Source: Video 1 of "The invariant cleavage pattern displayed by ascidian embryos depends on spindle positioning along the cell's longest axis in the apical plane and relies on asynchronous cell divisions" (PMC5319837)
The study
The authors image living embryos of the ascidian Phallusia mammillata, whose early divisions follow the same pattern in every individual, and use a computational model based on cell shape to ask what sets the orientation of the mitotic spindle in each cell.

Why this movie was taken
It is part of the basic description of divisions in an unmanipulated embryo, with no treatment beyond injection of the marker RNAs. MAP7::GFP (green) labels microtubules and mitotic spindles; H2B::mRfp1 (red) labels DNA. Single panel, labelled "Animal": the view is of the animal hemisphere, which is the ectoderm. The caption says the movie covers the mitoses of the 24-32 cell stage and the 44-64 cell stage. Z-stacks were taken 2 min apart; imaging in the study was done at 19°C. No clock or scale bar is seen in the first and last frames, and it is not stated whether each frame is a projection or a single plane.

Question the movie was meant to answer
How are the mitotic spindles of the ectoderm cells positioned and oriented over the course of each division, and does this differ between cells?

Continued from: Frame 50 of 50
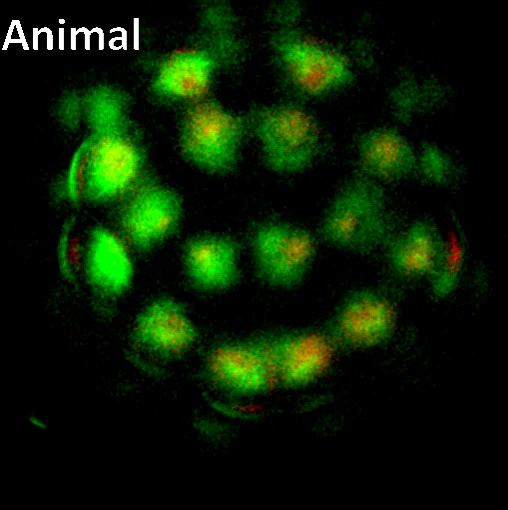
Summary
In each ectoderm cell, centrosomes reorganise an interphase microtubule array into a spindle, and the final spindle axis places the daughters. The movie shows two such rounds; nominal times assume 2 min per frame.

Eight cells stayed in interphase until about 24 min while their nuclei grew. They entered mitosis nearly together (frames 14-15, 26-28 min), carried bipolar spindles by 32 min and separated chromosomes at about 38-40 min. By 50 min nuclei were re-forming and MAP7 necks linked inner and marginal sisters, giving sixteen ectoderm cells.

A second interphase followed. MAP7 was clearly paired around marginal nuclei by frame 41 (80 min), and around most inner ones by 82 min. Several inner spindles turned between about 84 and 94 min, then chromatin separated and sister masses parted by 98 min, before every division was clearly complete.

Dynein pulling on astral microtubules is the probable motor and cell shape a probable guide; neither was visible. The brief H2B loss at frame 7 was a lost channel.

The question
The movie answers partly: spindle positioning does differ between cells. The a5.4 axes were set before nuclear breakdown and changed only a few degrees through anaphase (frames 15-23). The b5.3 spindles appeared to rotate about 30° and 50° (frames 15-17), but probable tilt in depth makes this uncertain.

The second round is clearer. Both a6.6 spindles assembled near transverse, then swung 45-55° with metaphase plates intact (frames 44-46) and slightly further by anaphase. Both a6.8 spindles turned steadily from front-to-back to an oblique, more transverse axis, one later than the other (frames 43-50). Mirror partners usually converged.

Marginal axes were often unreadable. Without cell outlines or known depth, the movie cannot show what sets the axes.

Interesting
1. The a6.6 and a6.8 spindles began at large angles to their mothers' division axes (about 50-75° and 80°), then turned back to within roughly 15° of them, whereas innermost posterior spindles ended near-perpendicular. Centrosome separation may supply a default that some cells override. Moderately sure of the pattern, unsure of the cause. Test: track centrosomes and membranes in 3D, reshape cells or inhibit dynein.

2. Marginal cells led their inner sisters into the second mitosis, although the first was nearly synchronous. Sister cells may inherit different cell-cycle timing through size, contents or fate. Fairly sure of the anterior and posterior lead, less of the lateral. Test: measure volumes and time nuclear breakdown in whole-embryo light-sheet movies, then alter sister size.

3. In the second interphase, nuclei centred early in a6.8, only late (around frame 39) in the innermost posterior cells, and stayed off-centre in the inner b5.3 daughters. Cells may differ in the forces that place nuclei, or in when those forces act, which could bias later spindle position. Moderately sure; depth could contribute. Test: cut microtubules locally with a laser and follow nuclei and spindles with membranes labelled.

